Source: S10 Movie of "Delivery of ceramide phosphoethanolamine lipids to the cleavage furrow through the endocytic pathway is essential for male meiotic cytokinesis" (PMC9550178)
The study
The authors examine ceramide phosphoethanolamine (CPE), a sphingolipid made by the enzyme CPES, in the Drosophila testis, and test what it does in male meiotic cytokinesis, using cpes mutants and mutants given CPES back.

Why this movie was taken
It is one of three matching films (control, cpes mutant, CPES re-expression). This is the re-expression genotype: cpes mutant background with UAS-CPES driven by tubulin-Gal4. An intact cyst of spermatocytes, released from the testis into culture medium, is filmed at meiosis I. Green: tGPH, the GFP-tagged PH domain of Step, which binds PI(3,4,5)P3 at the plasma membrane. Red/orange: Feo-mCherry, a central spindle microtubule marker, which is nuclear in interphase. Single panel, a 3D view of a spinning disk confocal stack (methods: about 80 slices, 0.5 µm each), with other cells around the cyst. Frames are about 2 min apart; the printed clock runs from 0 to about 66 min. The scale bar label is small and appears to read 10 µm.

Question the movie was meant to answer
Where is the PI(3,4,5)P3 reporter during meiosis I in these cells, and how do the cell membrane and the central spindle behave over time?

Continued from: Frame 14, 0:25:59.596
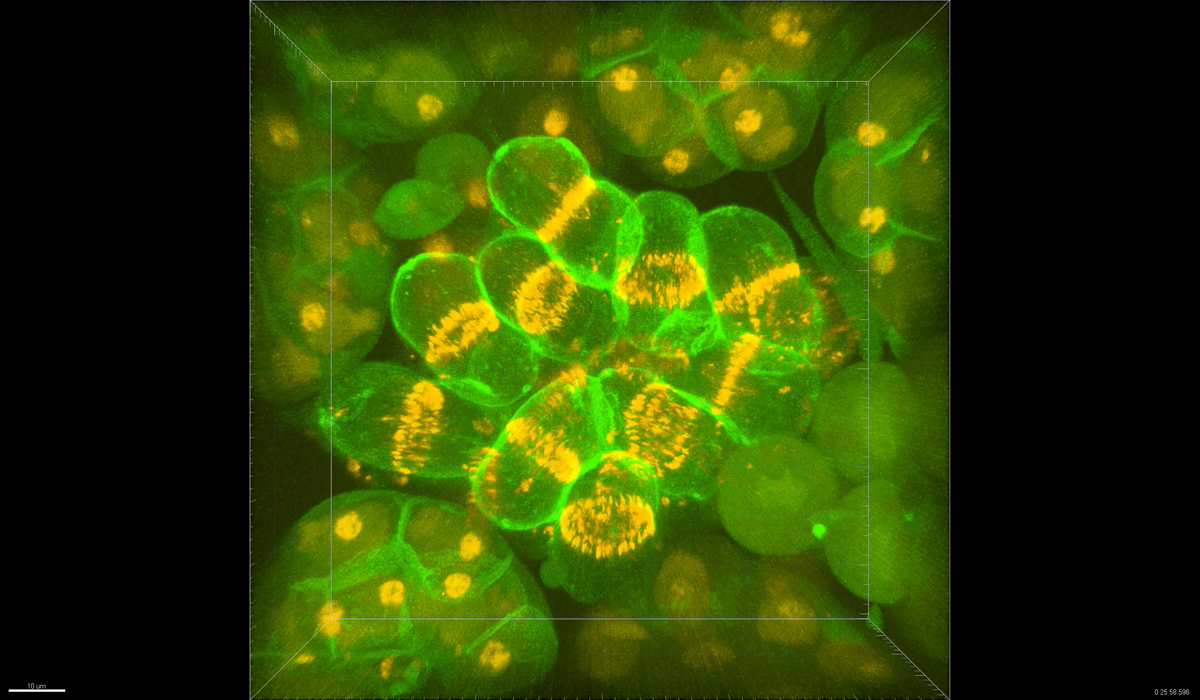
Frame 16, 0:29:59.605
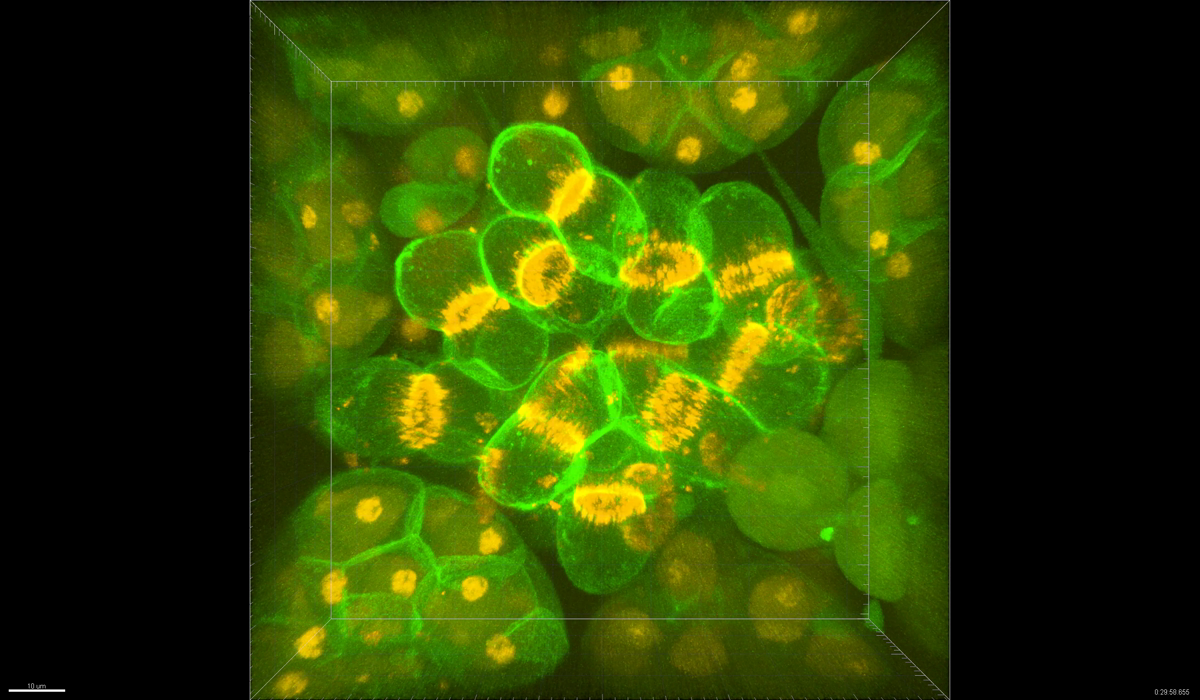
Cytokinesis has spread through the cyst: several sister spermatocytes now furrow while their central spindles are drawn inward. In the uppermost cell the waist deepens and the Feo band shortens and thickens, as expected if a contracting actomyosin ring pushes peripheral microtubule bundles together. The upper left and upper middle cells now have two rounded lobes either side of a narrower band, and the bottom cell's broad barrel becomes a compact band. Where midzones face us obliquely, Feo outlines a hoop, supporting the earlier reading of bundles near the cortex.

tGPH remains continuous around both lobes and into the furrows without clear equatorial enrichment, so PI(3,4,5)P3 stays broadly cortical during ingression. The lobes round up smoothly, probably because membrane supply and cortical tension keep pace.

The lower central and far left cells lag, with wider bands of separate streaks and shallow or no waists. Additional Feo bands beside the bottom and right-hand cells probably belong to deeper sisters. No furrow is complete yet.

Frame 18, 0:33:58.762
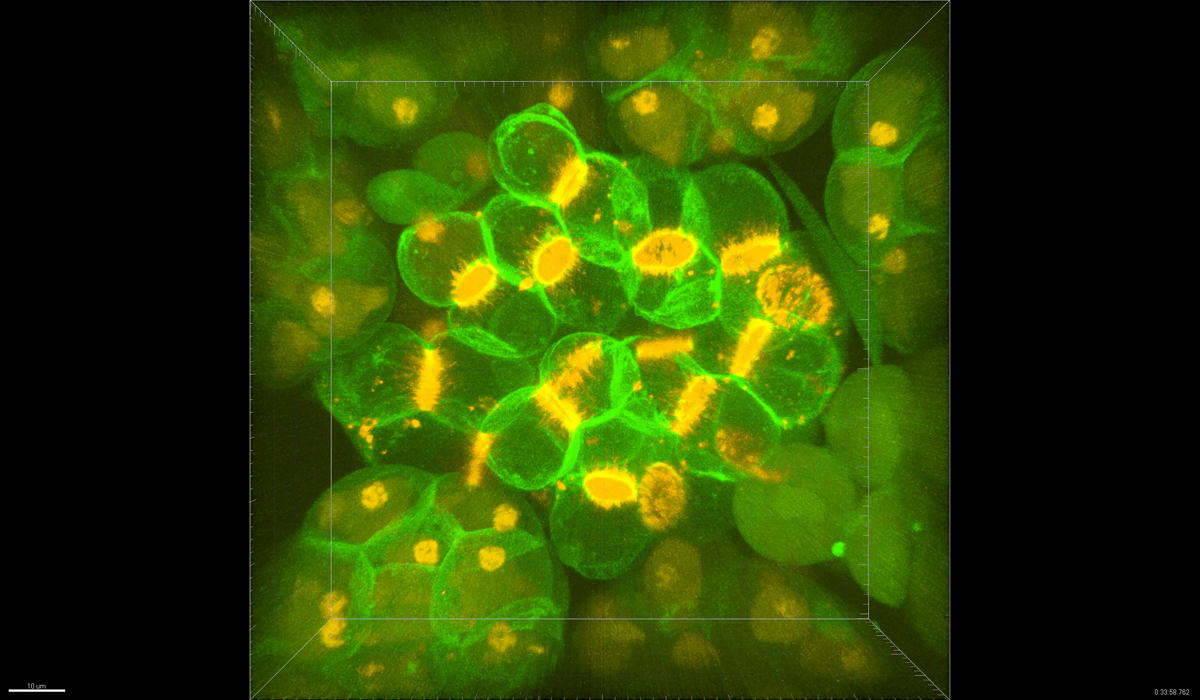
The lagging sister spermatocytes now catch up in cytokinesis, while the leading cells tighten their central spindles further. The far left and lower central-right cells, which had broad bands of separate Feo streaks, compact them into narrow bars. The far left cell's membrane now notches inward toward both ends of its bar. In the bottom, upper left and upper middle cells, open hoops shrink into dense ovals, as expected if ring contraction crowds peripheral bundles together. The uppermost cell changes least, so its ingression is probably slowing, although tilt could hide some narrowing.

The deeper Feo structures also sharpen into bars and discs beside the bottom and right-hand cells, supporting their identity as sister midzones. About sixteen are now discernible, matching the usual spermatocyte number in a fly cyst.

tGPH lines the lobes and notches without clear furrow enrichment, so PI(3,4,5)P3 remains cortical. Its streaky patches lie mainly at cell contacts and probably reflect folded or face-on membrane. No furrow has closed to a narrow bridge.

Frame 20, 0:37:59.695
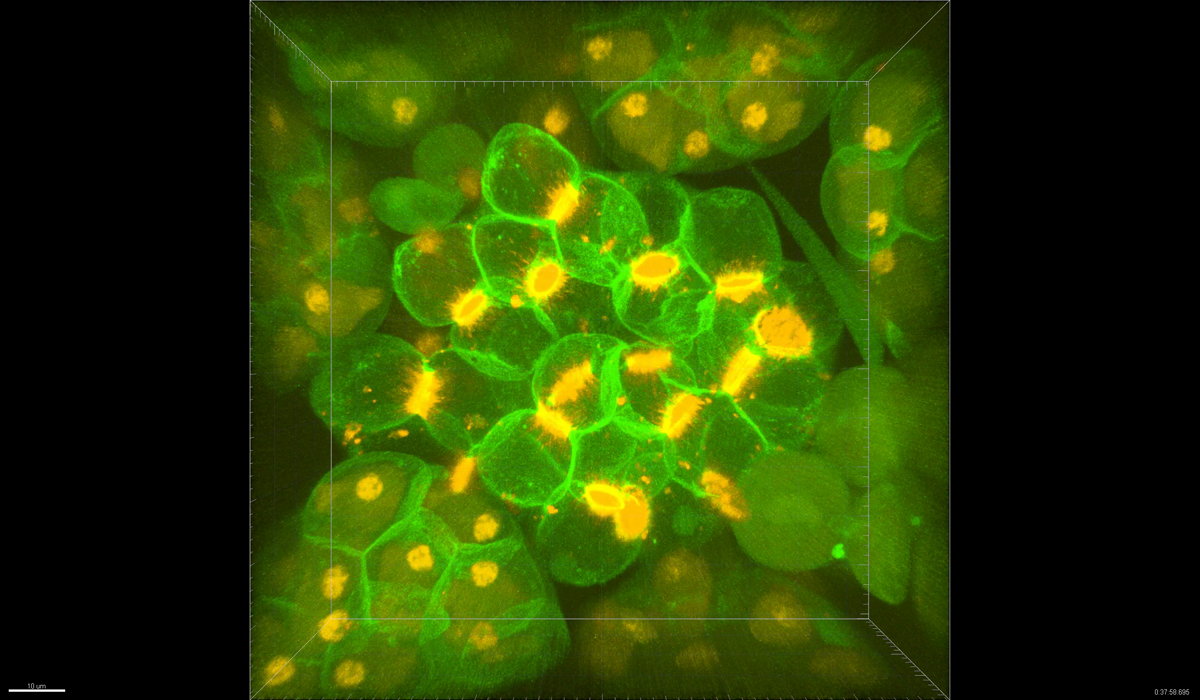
The spermatocytes keep furrowing, and their central spindles are cinched further inward. The upper middle cell's Feo oval narrows from roughly 12 to 9 µm and the bar to its right shortens as well, consistent with an actomyosin ring crowding peripheral bundles together. The far left cell's notch deepens, separating two rounder lobes. The uppermost cell's midzone also narrows, from about 10 to 7.5 µm, so its ingression has not stalled.

The late sisters compact abruptly. The large disc at the cyst's right edge and the one beside the bottom cell change from speckled, separate bundles into dense plates, mostly in the last two minutes, while the faint lower right patch condenses into a bar. These last two plates now look brighter because bundles merge, though rotation toward an edge-on view may contribute. The bottom pair overlaps in projection as the cyst shifts; nothing shows fusion.

tGPH stays continuous along lobes and furrows, and thin tGPH rims now border the dense hoops where the furrow membrane hugs the midzone. In the upper cells these rims are no brighter than the free outlines, so PI(3,4,5)P3 is present in the furrow membrane but remains broadly cortical. No furrow has visibly regressed, but none is yet a narrow bridge.

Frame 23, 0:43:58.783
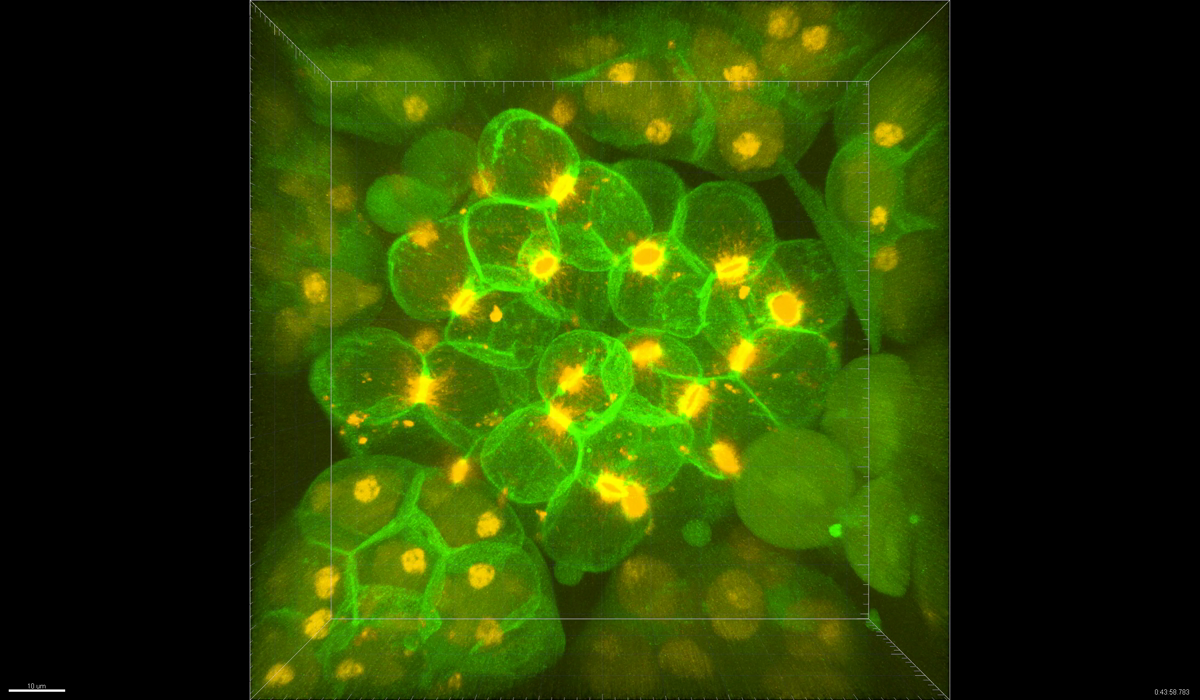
The sister spermatocytes are nearing the end of furrow ingression, their midzones cinched into short plugs between increasingly rounded daughters. The disc at the cyst's right edge shrinks from about 11 to 7 µm, and the upper middle oval from about 9 to 6.5 µm. This shrinkage across differently oriented midzones points to real constriction rather than tilt, probably by actomyosin rings crowding the bundles together. The late sisters have largely caught up, and no furrow visibly regresses.

tGPH outlines the daughters continuously, including a central one that now shows an almost complete circle. At the right-edge cell, which shows its hoop nearly face-on, the tGPH rim around the midzone is now about twice as bright as that cell's own free edge. PI(3,4,5)P3 may therefore be starting to concentrate in the furrow, although the folded furrow holds two membranes close together and could double the signal by itself. Other sisters show no clear excess.

A small tGPH-bounded lobe filled with Feo-positive fibres surrounds the upper left plug; it is probably the funnel-shaped neck of one daughter seen through the other. Another lobe bulges from the bottom cell and may be a bleb. Feo clumps beside two midzones remain distinct from the plugs, again favouring aggregates. Stable ring canals cannot yet be confirmed.

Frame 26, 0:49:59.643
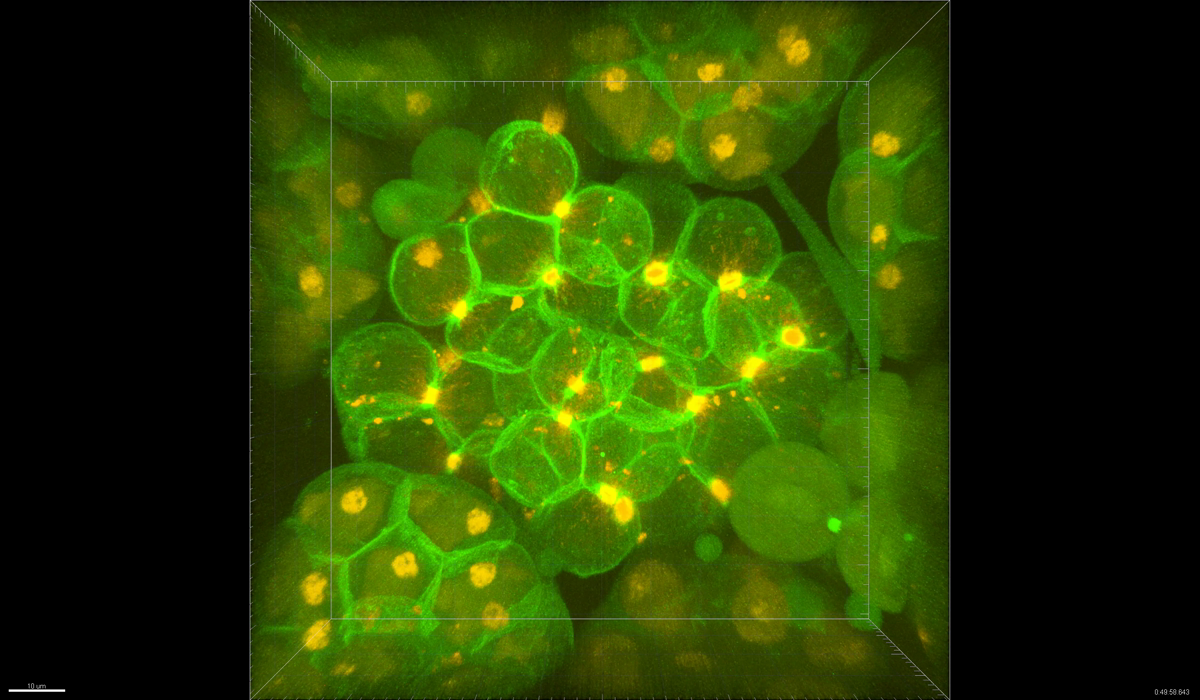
The daughter spermatocytes are finishing ingression, and their central spindles are condensing into compact plugs at the narrow necks between them. The cyst's right-edge disc shrinks from about 7 to 4.5 µm, roughly half its earlier pace, and the upper middle one from about 6.5 to 4.7 µm, as expected when rings approach their final diameter. The upper left plugs are smaller still. Feo-positive fibres radiating from many plugs also shorten and thin, probably as peripheral microtubules are disassembled or drawn into the midbody; they persist longer on the right, where sisters lag.

tGPH stays continuous around both daughters and up to the necks, and its rim at the right-edge neck remains about twice as bright as that cell's free edge. PI(3,4,5)P3 thus stays on the membrane as it is partitioned and is probably denser, or more folded, at the neck. Rounded daughters press together along broad contacts, and no furrow visibly reopens.

The small tGPH-bounded lobe around the upper left plug shrinks together with the plug and is gone within a few minutes, which fits a funnel-shaped neck narrowing with its ring. The necks suggest maturing intercellular bridges, but without a ring canal marker, stable ring canals remain an inference.

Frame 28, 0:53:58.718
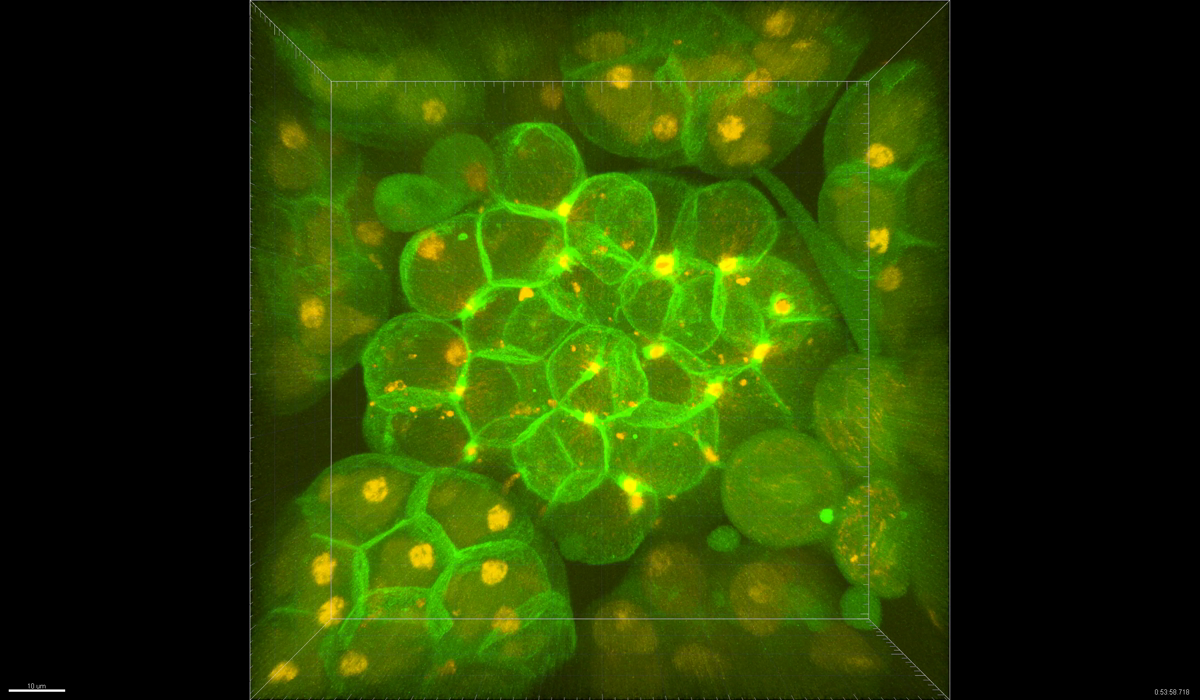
The daughter spermatocytes are passing from ingression into bridge maturation. Feo plugs shrink and dim across the cyst, most clearly on the left, and the fibres radiating from them have largely gone, as expected when midzone microtubules disassemble after the furrow has narrowed. The right-edge plug tightens from about 4.5 to 3 µm at an unchanged pace of about 0.4 µm per minute, and no neck reopens.

tGPH now stands out plainly at the necks, as a complete halo around the right-edge plug, about 2.5 times as bright as that cell's free edge, and as bright patches beside several left and upper ones. PI(3,4,5)P3-bearing membrane is therefore concentrated at late bridges. Tightly curved, folded membrane probably contributes, so a higher lipid density is not proven. The daughters also pack closer, with the left-hand cells moving inward.

Outside the cyst, three large rounded cells on the lower right now load Feo onto scattered streaks, the lowest first, so they are entering anaphase about 40 minutes after their nuclei released most of their Feo. This sequence shows that the loss was meiotic entry rather than simple leakage.

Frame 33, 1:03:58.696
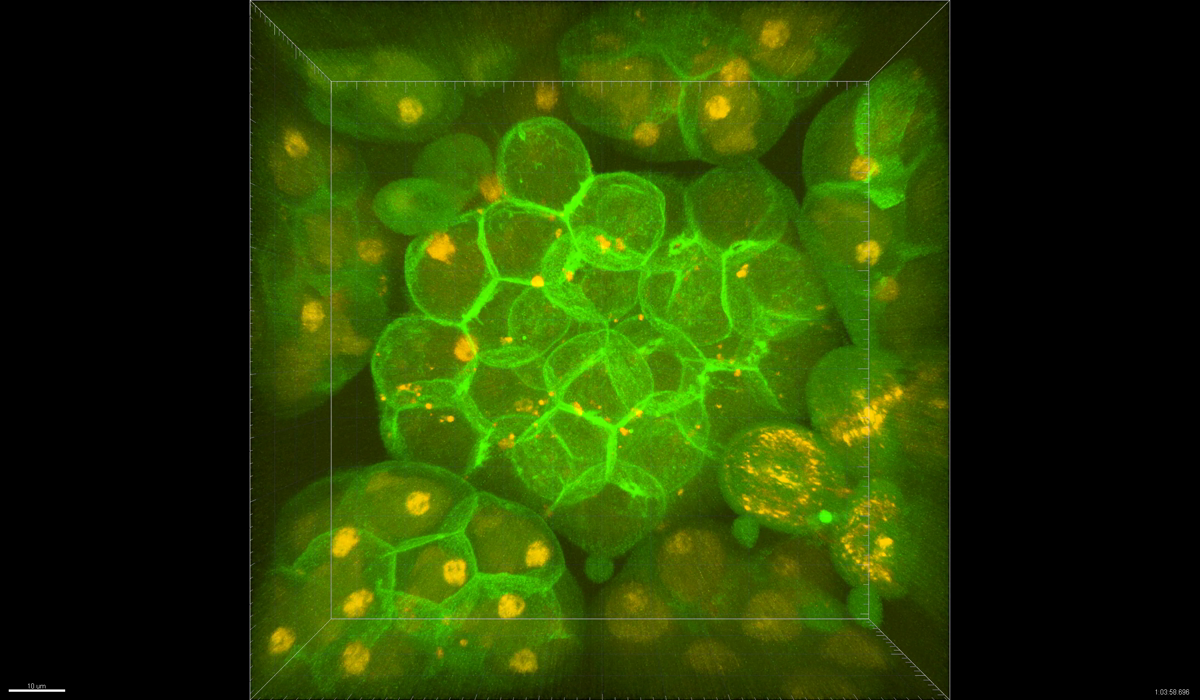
The daughter spermatocytes have dismantled their central spindles, leaving narrow membrane-lined connections. Feo fades from the remaining plugs within about six minutes, last in the right-hand sisters that lagged throughout, probably as midzone microtubules depolymerise and Feo disperses. The older clumps outlast every plug, confirming they are not midzones.

tGPH remains where plugs were. The right-edge halo stays as a ring while its Feo core empties, then opens into a curl and is hidden by overlapping membrane. At two upper right necks tGPH outlines rings a few micrometres wide with dark centres of roughly 1 to 2 µm, brighter than free outlines elsewhere in the cyst; at several others it forms ruffled patches. Because the rings sit exactly where plugs disappeared, they fit open intercellular bridges, and fly germline ring canals are 1 to 2 µm across (PMC8870657). Curved, folded membrane may still add to the brightness. The daughters stay rounded and no pair clearly re-fuses.

Outside the cyst, the lower right neighbours now repeat the earlier sequence: faint Feo streaks become short bright bundles, and one cell aligns them into a band, confirming anaphase entry there.

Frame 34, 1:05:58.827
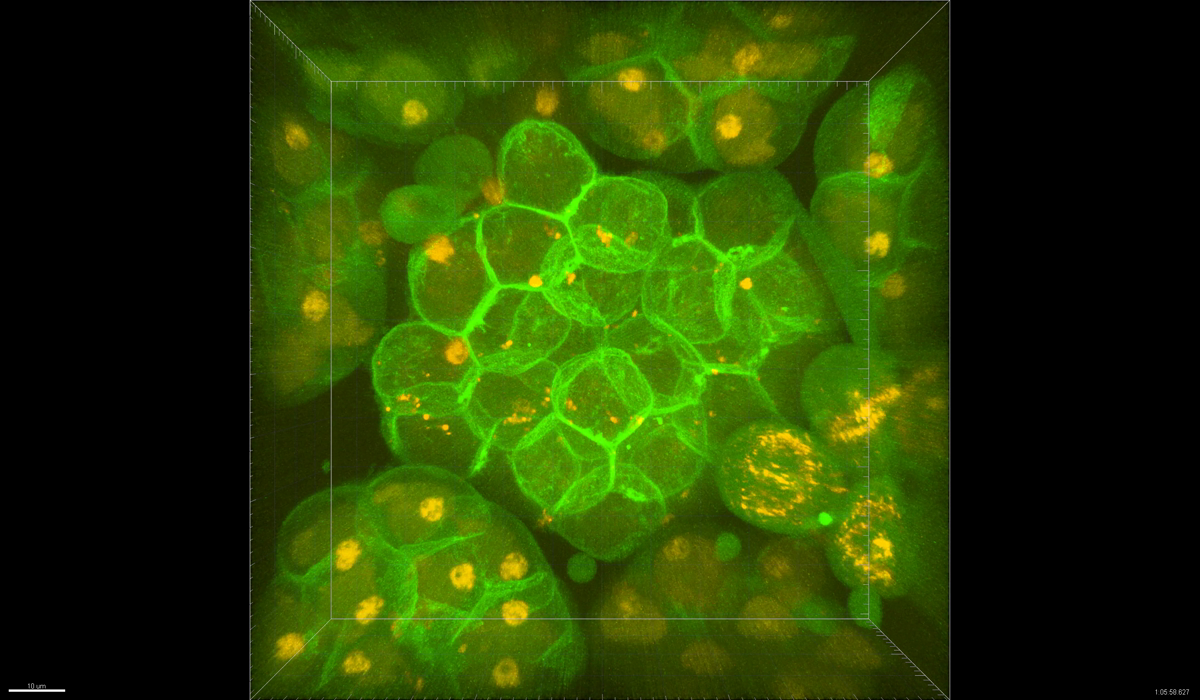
The daughter spermatocytes hold their divided state: no pair re-fuses and no Feo plug re-forms, so the furrows remain stable for at least the roughly ten minutes since most midzones dispersed. The daughters round and repack against one another, including a lower central cell that now shows a clearer, tighter outline, partly because the cyst has shifted. tGPH still surrounds them and is strongest at shared contacts, where two membranes add together.

One of the two upper right tGPH rings still shows a slit-like dark centre, while the other has become a short bright bar, as a ring would if turned on edge. Both stay where Feo plugs used to be, which supports late PI(3,4,5)P3-rich membrane at the bridges, though without a ring canal marker their openness is inferred.

The anaphase neighbours keep gathering Feo: their short bundles join into longer, denser streaks, probably as antiparallel overlaps are crosslinked and focused. In this cyst, CPES re-expression accompanies ordered midzones and furrows without visible regression, but attributing that to CPES requires the mutant film.

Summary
Fly spermatocytes divide by coupling a central spindle to a contractile furrow while the plasma membrane reshapes around them. For about 12 minutes this cyst stayed before anaphase: Feo was diffuse apart from persistent clumps, and tGPH outlined every cell. Feo loaded onto microtubule bundles from about 14 minutes, and these gathered into mid-cell bands by 22 minutes. The first convincing furrow appeared at 26 minutes in the uppermost cell, the one with the tightest band, and its sisters followed by 30 to 38 minutes. The midzones then shrank into compact plugs by 44 to 50 minutes, probably drawn in by actomyosin rings that were not labelled here. Feo dimmed from about 54 minutes and had left nearly all plugs by 60 minutes. At 66 minutes the daughters remained rounded and packed together, with no visible furrow regression. In the matching control film, furrows also close to small tGPH rings; in the mutant film, midzones form and begin to narrow, but the furrows regress and the cells end undivided. The re-expression cyst therefore behaves like the control, which supports rescue by CPES, with one cyst per genotype compared here.

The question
Largely answered. The reporter marks the plasma membrane throughout: it surrounds the spermatocytes before division (0 and 10 minutes), enters the first furrows without enrichment (26 to 34 minutes), and stays on daughter membranes (66 minutes). It then concentrates around the closing midzone: at the clearest, right-edge neck it is about twice as bright as the same cell's free edge at 44 minutes and 2.5 times at 54 minutes, and rings remain after Feo leaves (60 to 64 minutes). The control film shows similar rings. Folded membrane could cause part of this. The central spindle forms before visible furrowing (14 to 22 minutes), narrows with ingression (26 to 50 minutes), then disassembles. Hidden necks and the short follow-up leave final bridge stability unresolved.

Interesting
First, the large rounded neighbours at lower right have diffuse tGPH with almost no membrane rim, yet release nuclear Feo around 8 to 18 minutes and assemble Feo bundles from about 52 minutes. Midzone assembly may not need strong cortical PI(3,4,5)P3. They resemble the mutant film's cells, so weak CPES expression is a guess, as is damage. Confidence is high for the observation, low for the cause. Film them through cytokinesis with a general membrane marker and CPE probe; weak expression predicts furrow regression.

Second, the sisters are staggered by several minutes, with right-hand cells lagging. Shared cytoplasm may spread an anaphase signal imperfectly. The lag is fairly certain; a directional wave is a guess. Map ring canals and timing together, using a Cdk1 activity sensor.

Third, the right-edge midzone narrows from about 11 to 7 µm between 38 and 44 minutes, then at a steady half pace to 3 µm by 54 minutes, while its tGPH rim brightens. Shrinking may simply crowd existing PI(3,4,5)P3 membrane into a shorter ring, without new lipid synthesis. Confidence is moderate for the sizes, low for the cause. Image tGPH with a general membrane dye and block PI3-kinase during closure.

